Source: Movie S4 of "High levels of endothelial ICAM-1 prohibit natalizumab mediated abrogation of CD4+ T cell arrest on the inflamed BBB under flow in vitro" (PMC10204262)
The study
The authors film human T cells flowing over models of the blood-brain barrier or over purified adhesion molecules, and test how blocking α4-integrins with natalizumab (NTZ, a multiple sclerosis drug) and/or blocking β2-integrins affects T cell arrest.

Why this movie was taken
It uses dishes coated with recombinant protein instead of endothelial cells. Human CD4+ Th1* cells, labelled with the dye CMFDA (green), are perfused over the coating; phase contrast and green are overlaid. Rows: ICAM-1 (top), VCAM-1 (middle), equimolar VCAM-1 + ICAM-1 (bottom). Left column: isotype control antibody. Right column, top to bottom: β2-integrin-blocking antibody, NTZ, both together. Low flow (0.1 dyn/cm²) for 4 min lets cells accumulate, then physiological shear (1.5 dyn/cm²) is applied. The yellow arrow shows flow direction (right to left). One image every 10 s; the caption states 9 min of recording, but the clock in the last usable frame reads 05:20 (min:s). Scale bar 200 µm.

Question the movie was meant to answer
How do the coating and the integrin-blocking treatment affect whether T cells stay attached under flow?

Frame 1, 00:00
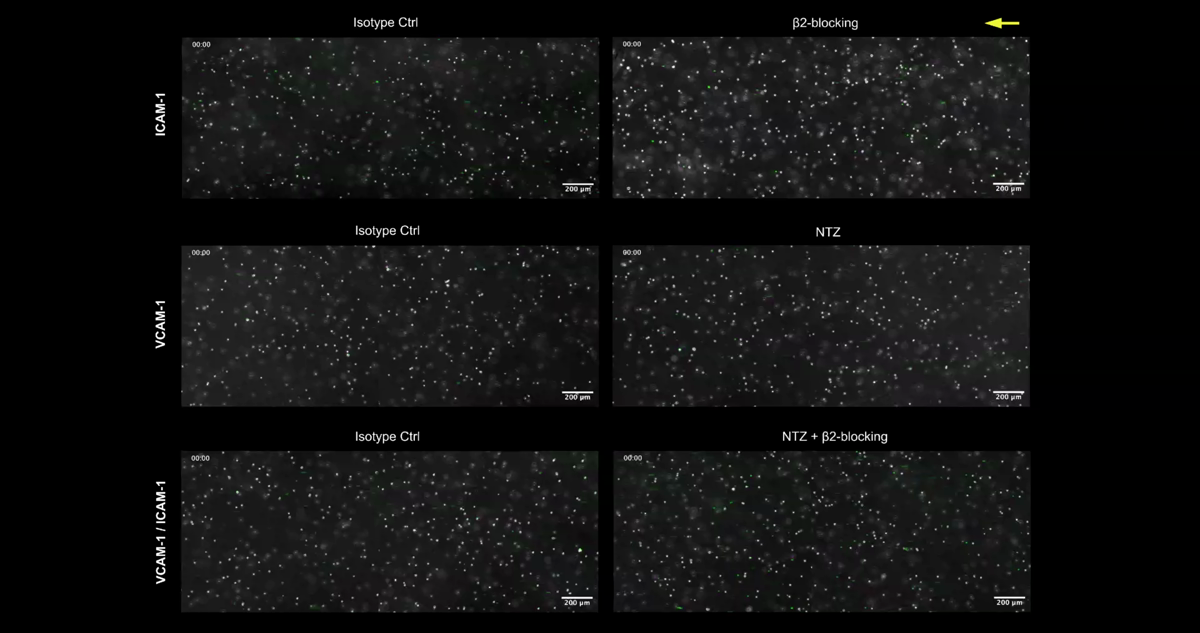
Th1* cells, human CD4+ effector T cells, are being perfused over purified adhesion molecules that replace the inflamed brain endothelium. Each cell carries two relevant integrin families: LFA-1 (αLβ2), the main T cell receptor for ICAM-1, and α4β1 (VLA-4), which binds VCAM-1. In vessels, these integrins slow and arrest T cells when enough bonds form, in a high-affinity state, to resist the drag of blood. With no endothelial cells to supply other ligands, each coating isolates one pathway, or offers both in the bottom row. The antibodies then test which integrin carries the load. The weak-flow phase gives cells time to make contact, and the later fifteen-fold rise in shear tests bond strength.

At this moment the chambers are in the accumulation phase, and treatment has not yet separated them. Many round, compact cells lie in focus near the coating in all six fields, and the β2-blocked ICAM-1 field is at least as crowded as its control. Blurred cells sit out of the focal plane, so many are probably still suspended and settling. This similarity suggests that delivery and sedimentation, rather than integrin binding, set the numbers now. One frame cannot separate bound cells from drifting ones. CMFDA is distinct in only a few cells, perhaps because moving cells smear their fluorescence, so it cannot yet identify adherent cells.

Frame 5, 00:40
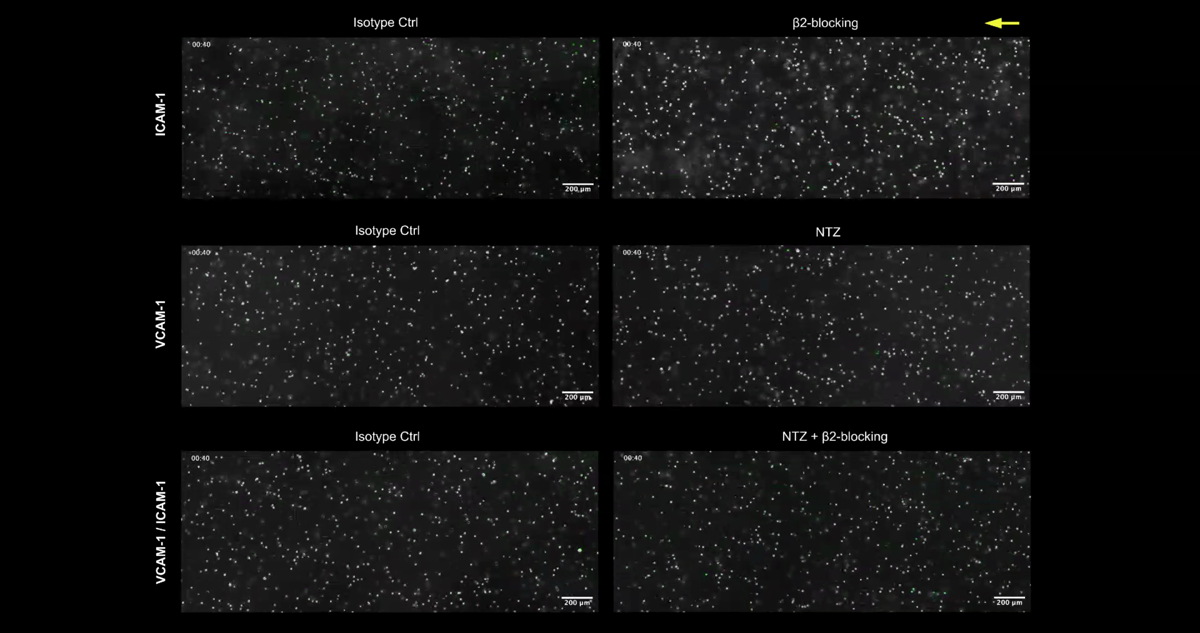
The T cells are settling onto all six coatings, but integrins have already begun to hold some of them where VCAM-1 is offered. Blurred cells above the focal plane have become fewer in most fields, while sharply focused cells remain dense, including under β2-blocking antibody and NTZ. Gravity, rather than adhesion, therefore brings cells to the surface.

Staying there is different. Between 00:30 and 00:40, about a third of the near-wall cells on the two VCAM-1-containing controls keep their places, roughly 130 to 140 cells in each. Under a tenth do so on the ICAM-1 control, and almost none in the three blocked fields, where nearly the whole pattern of cells is replaced in 10 s. This fits α4β1 capturing cells directly from slow flow, as it is known to do, while LFA-1 captures them more slowly. Cells without a usable integrin are carried along the wall, by hundreds of micrometres in 10 s. Crowding still looks alike on every coating, so cell density hides a treatment effect that persistence in place already shows.

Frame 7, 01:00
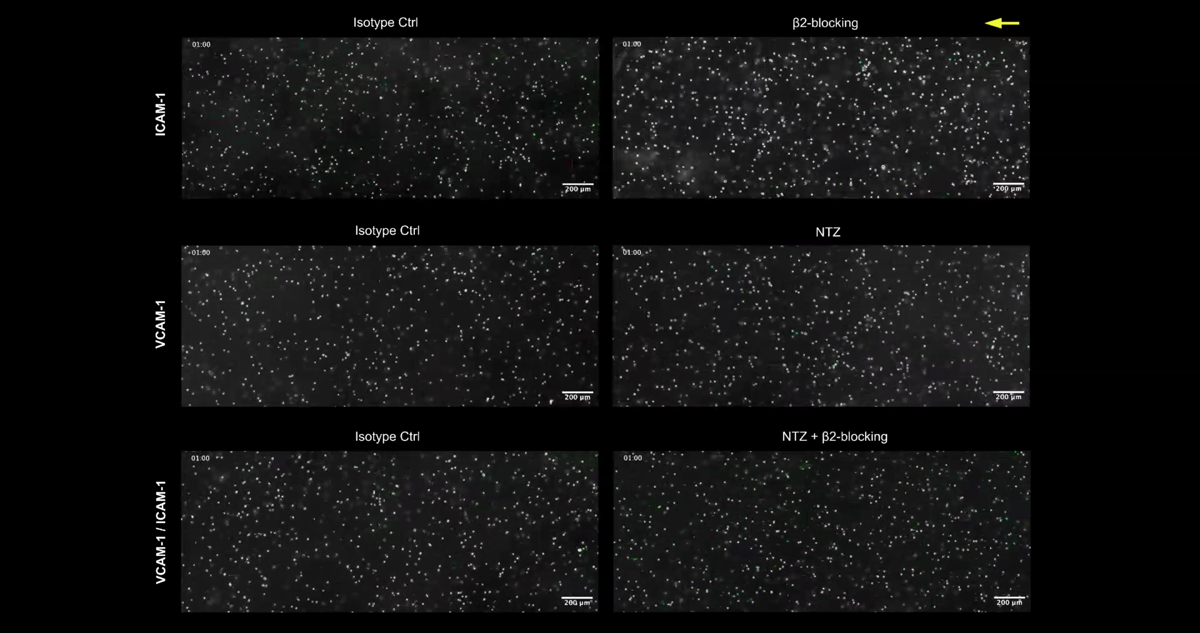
The T cells remain round and keep accumulating, and in the untreated fields more of them are now being held. The number of cells in focus has risen on every coating since 00:40, including under β2-blocking antibody, NTZ or both, because settling still outpaces removal by this weak flow.

The fate of the settled cells differs. Between 00:50 and 01:00, about 200 cells on each VCAM-1-containing control stay in place, over 40% of those near the wall. The ICAM-1 control holds about 80, roughly one in six, so unblocked LFA-1 arrests cells too, but fewer of them. In the blocked fields almost every cell has moved. There the pattern shifts downstream at about 40 to 50 µm/s, so an unbound cell would cross the field in about one minute and be replaced from upstream.

More blurred cells persist over β2-blocked ICAM-1 than elsewhere, which probably reflects cell delivery or focus rather than the antibody. A rising count under blockade therefore reports supply, not attachment.

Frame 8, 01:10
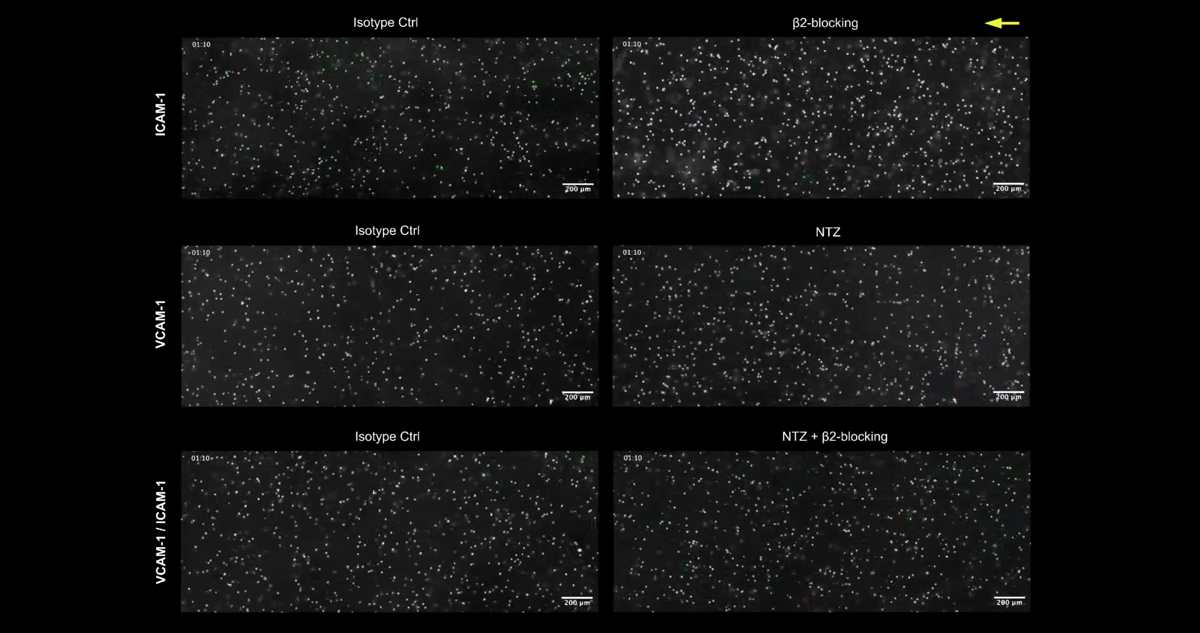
The untreated T cells continue to be captured one by one, while the blocked cells are simply conveyed along the wall. Over these 10 s, nearly half of the cells on VCAM-1 and about four in ten on VCAM-1/ICAM-1 stay where they were, against about one in seven on ICAM-1. Over β2-blocked ICAM-1, NTZ-treated VCAM-1 and the doubly blocked mixture, almost no cell can be matched to its earlier position. Each treated field differs from its own control under the same nominal flow, so the lack of lasting contacts probably comes from losing LFA-1 or α4β1 function rather than from weak drag alone.

Many control cells also still drift, most of all on ICAM-1, as expected if a cell must form enough bonds before it stops. Cell density remains similar in every field. Blurred cells persist over β2-blocked ICAM-1, so delivery there continues and replaces the cells that leave.

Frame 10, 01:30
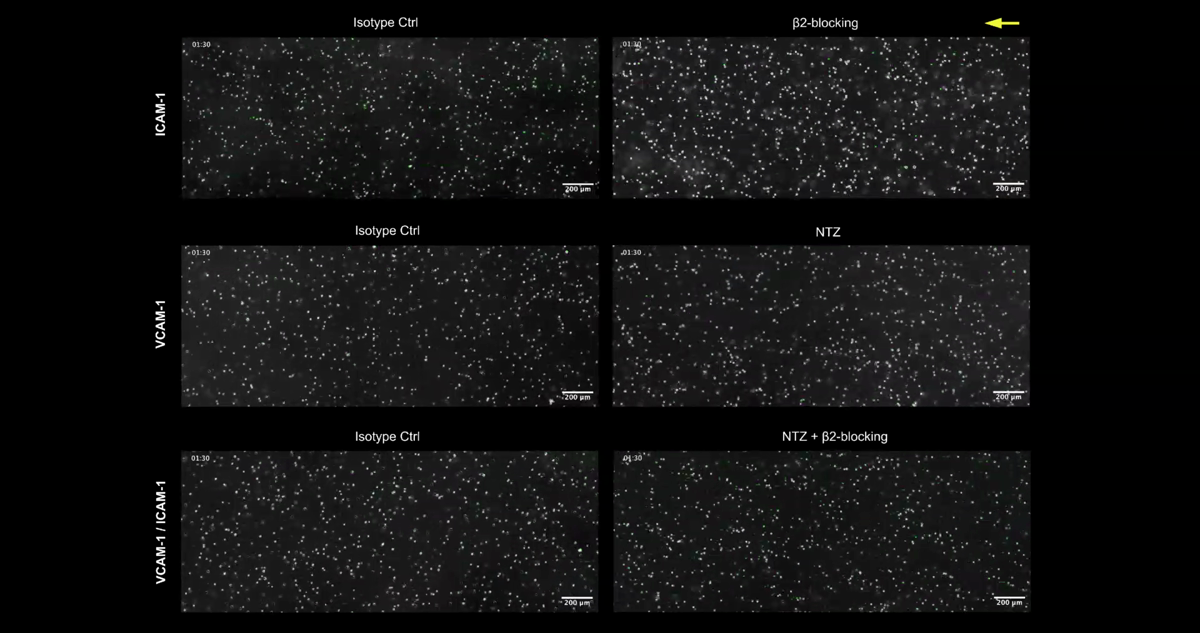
T cells are now accumulating as arrested cells wherever VCAM-1 meets unblocked α4β1. Between 01:20 and 01:30, over half of the near-wall cells on VCAM-1 and on VCAM-1/ICAM-1 stay in place, about 280 in each field. The brightest, unmoving bodies on these coatings are therefore part of a large held population.

The ICAM-1 control lags. About one cell in five is held, so most untreated Th1* cells there still drift, and its brightest CMFDA-labelled cells occupy largely different places than before. LFA-1 may engage more slowly because its high-affinity state usually needs activation, for example by chemokine, and none is mentioned. The held share on ICAM-1 is nevertheless growing, and over β2-blocked ICAM-1 it stays near zero, so those holds depend on LFA-1.

Most cells over NTZ-treated VCAM-1 again cannot be matched between images. The densest haze over β2-blocked ICAM-1 stays put despite flow, so that part is probably background rather than suspended cells.

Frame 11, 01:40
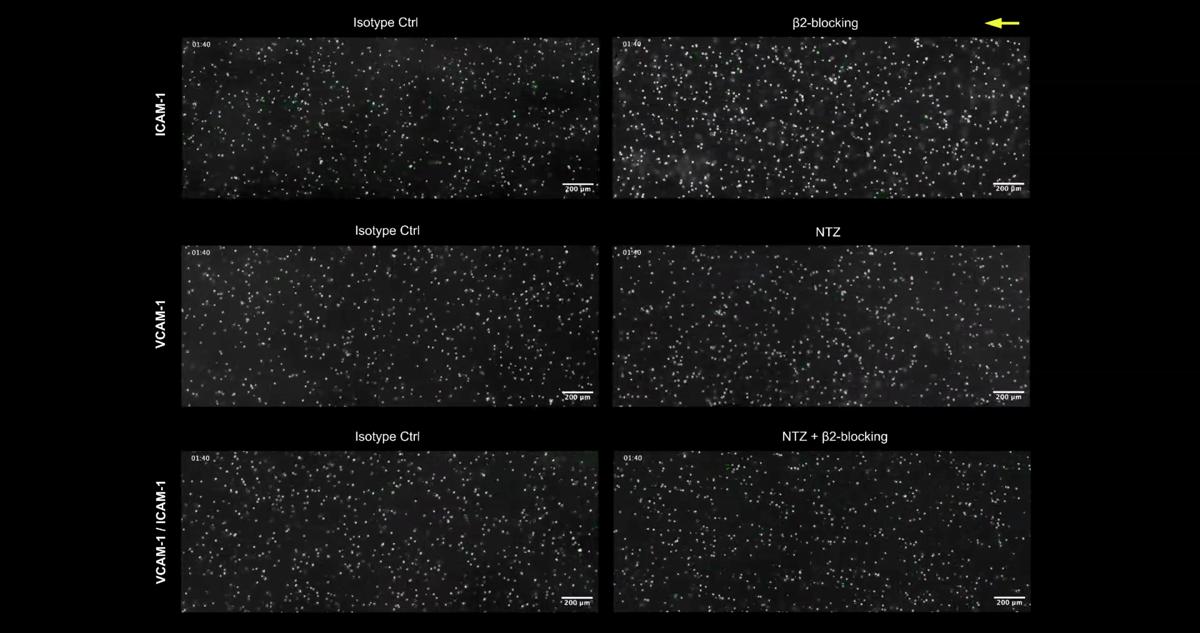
Arrest continues in the untreated fields without an obvious change in how crowded they look. Over these 10 s a little over half of the cells on both VCAM-1-containing controls stay in place, and about 120 cells, between a fifth and a quarter, stay on ICAM-1. Drifting cells still fill the spaces between the held ones, which is why density resembles that in the blocked fields.

Over β2-blocked ICAM-1, NTZ-treated VCAM-1 and the doubly blocked mixture, almost every cell again lies in a new position, so contacts with the coating are brief or absent. On the ICAM-1 control, the brightest CMFDA-labelled cells of 10 s ago are mostly no longer recognisable in place. This fits a coating where the majority still moves, and shows that a few bright cells are a poor sample of a population that includes both states.

Weak shear shows who is caught, but not how firmly. The strength of the α4β1 and LFA-1 bonds remains to be tested by stronger drag.

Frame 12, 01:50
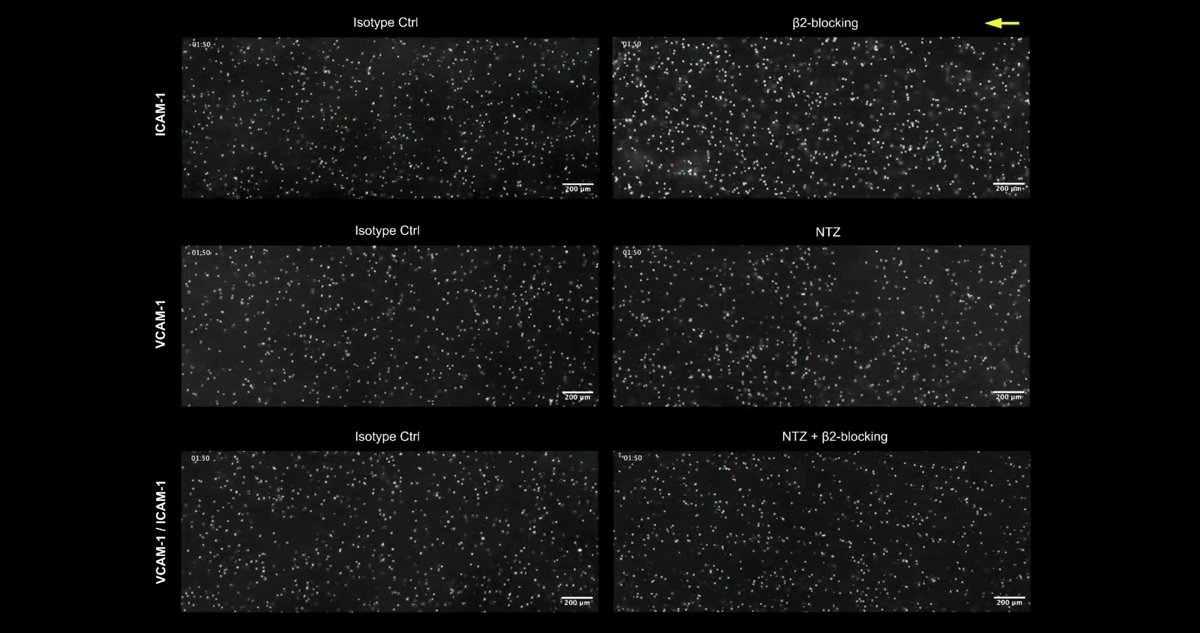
Untreated T cells are still being added to the held population, and the blocked ones are still passing through. About 310 cells on VCAM-1, 330 on VCAM-1/ICAM-1 and 150 on ICAM-1 keep their places over these 10 s, slightly more than before on each. LFA-1 alone now holds about a quarter of the cells beside its ligand.

The blocked fields show the opposite behaviour. Over NTZ-treated VCAM-1, a cell-poor patch now lies near one side of the field where cells were scattered 10 s ago. Cells held by α4β1 should not clear like this under weak shear, so these were probably drifting along the wall.

A small group of cells, some with distinct CMFDA, has appeared over β2-blocked ICAM-1 beside the stationary hazy patch. They could be passing through together or caught nonspecifically on something there; a single image cannot show LFA-1-independent arrest.

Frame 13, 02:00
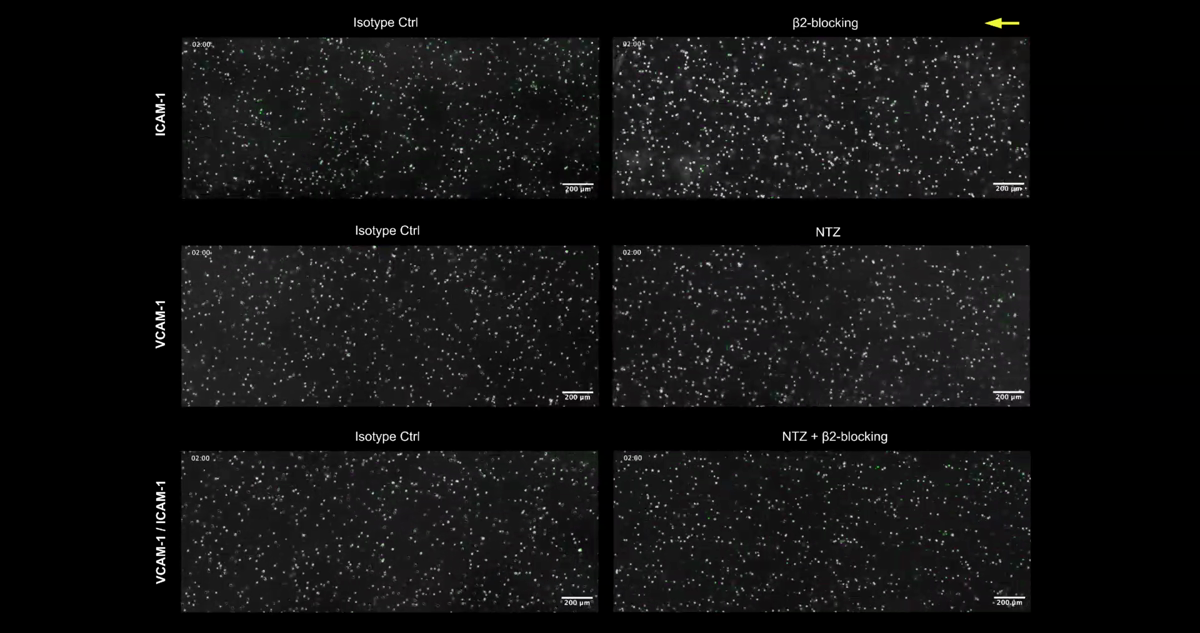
Held T cells now make up about six in ten of those near the wall on both VCAM-1-containing controls and more than a quarter on ICAM-1, so arrest is still building. The total number of cells in each field changes little over these 10 s, because cells become held as others drift on.

In the blocked fields, two local patterns from 10 s ago have dissolved, which supports drift. On NTZ-treated VCAM-1, the cell-poor patch again contains scattered cells, so flow or settling has resupplied it. It was probably a gap in a moving stream, not a place where the coating had released cells. Over β2-blocked ICAM-1, the compact group beside the hazy patch is no longer recognisable, so it was probably passing through rather than captured nonspecifically. A CMFDA-labelled cell nearby could be a new arrival.

With both integrin families blocked, the coating stays as populated as before, yet almost no cell keeps its place. Occupancy there reports supply, while persistence reports integrin bonds.

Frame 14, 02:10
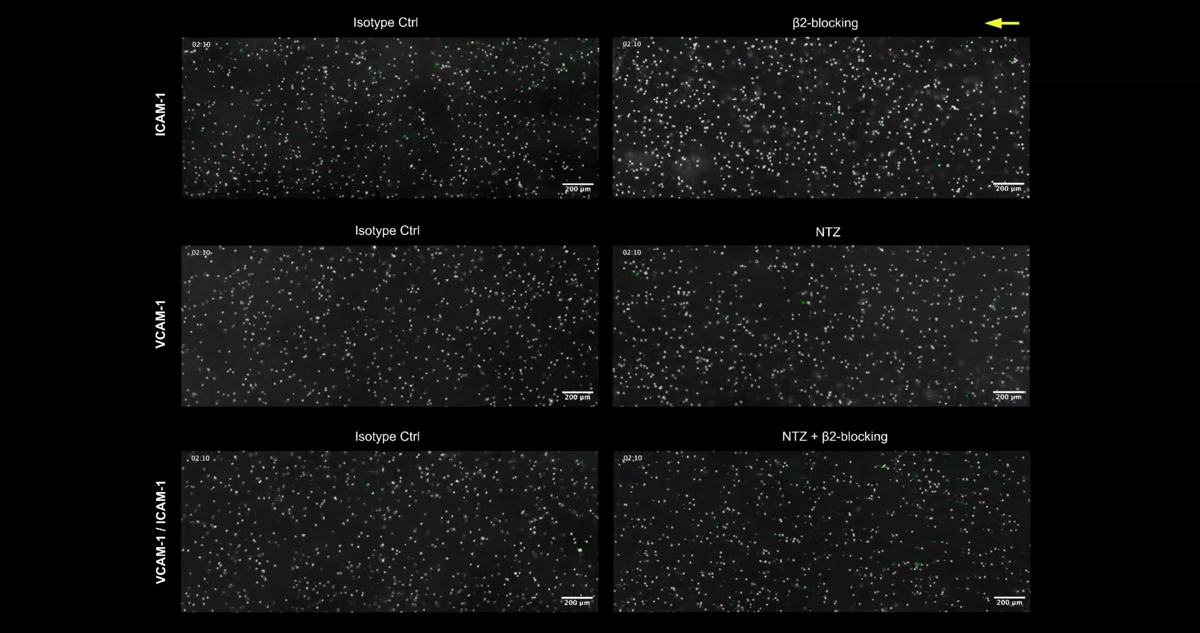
The integrins of untreated T cells continue to turn drifting cells into held ones, with about 360 to 380 cells staying in place on each VCAM-1-containing control and about 175 on ICAM-1. ICAM-1 shows little gain over these 10 s.

Most cells over β2-blocked ICAM-1 and NTZ-treated VCAM-1 have again changed position, and a new cell-poor area lies within the NTZ field, away from the gap that refilled earlier. Such shifting gaps fit an uneven stream of unbound or weakly held cells better than α4β1-mediated arrest followed by release.

A compact, strongly CMFDA-labelled cell has appeared over β2-blocked ICAM-1 where none stood out 10 s ago. It may be pausing or merely passing; it would have to stay in place to suggest LFA-1-independent attachment. Labelled cells also stand out on the ICAM-1 control and under double blockade, whereas most of the held cells on VCAM-1 show little distinct CMFDA. The dye is therefore a poor sign of adhesion here.

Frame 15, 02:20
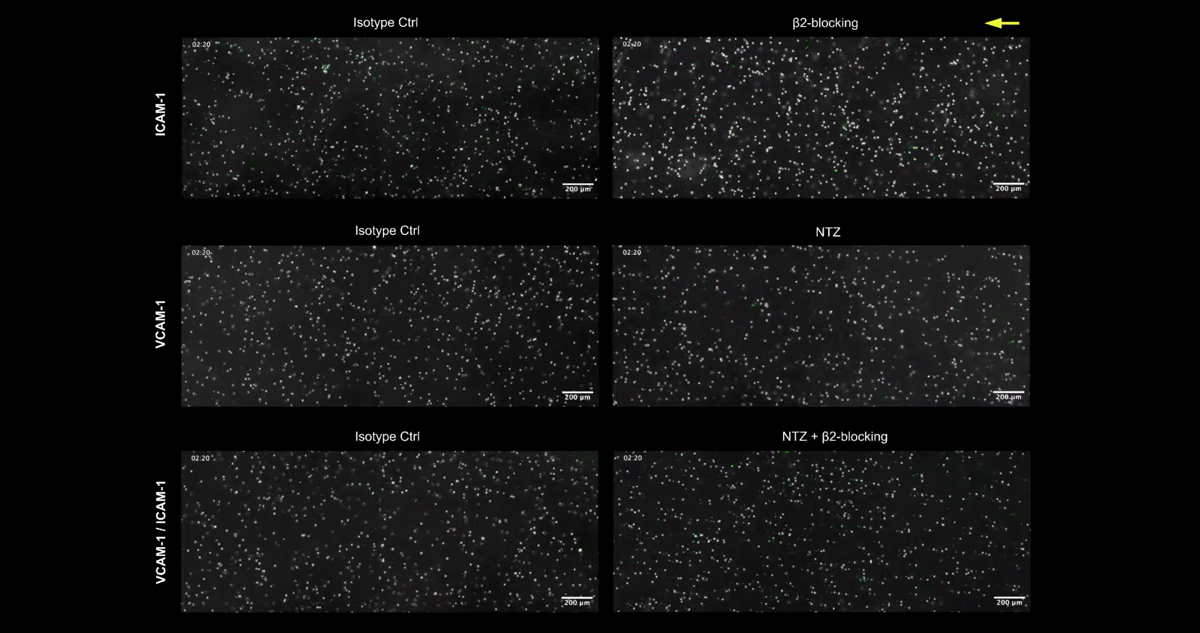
Untreated T cells are still arresting, while those under blockade stream along the wall. About two thirds of the cells on both VCAM-1-containing controls now keep their places over 10 s, and nearly a third on ICAM-1.

The compact, strongly CMFDA-labelled cell over β2-blocked ICAM-1 has left its place, so it was not arrested. A similar labelled cell now lies roughly 650 µm downstream at nearly the same lateral position. If it is the same cell, it travelled at about 65 µm/s, faster than the shift of about 40 µm/s that best aligns the surrounding cells. Forty micrometres per second is itself what a freely carried cell just above the wall should reach at this shear, so the coating brakes these cells little without LFA-1. A cell riding slightly farther from the wall would move faster. A different labelled cell could also have arrived instead.

Cells over NTZ-treated VCAM-1 also occupy new positions, which again fits drift without lasting α4β1 bonds.

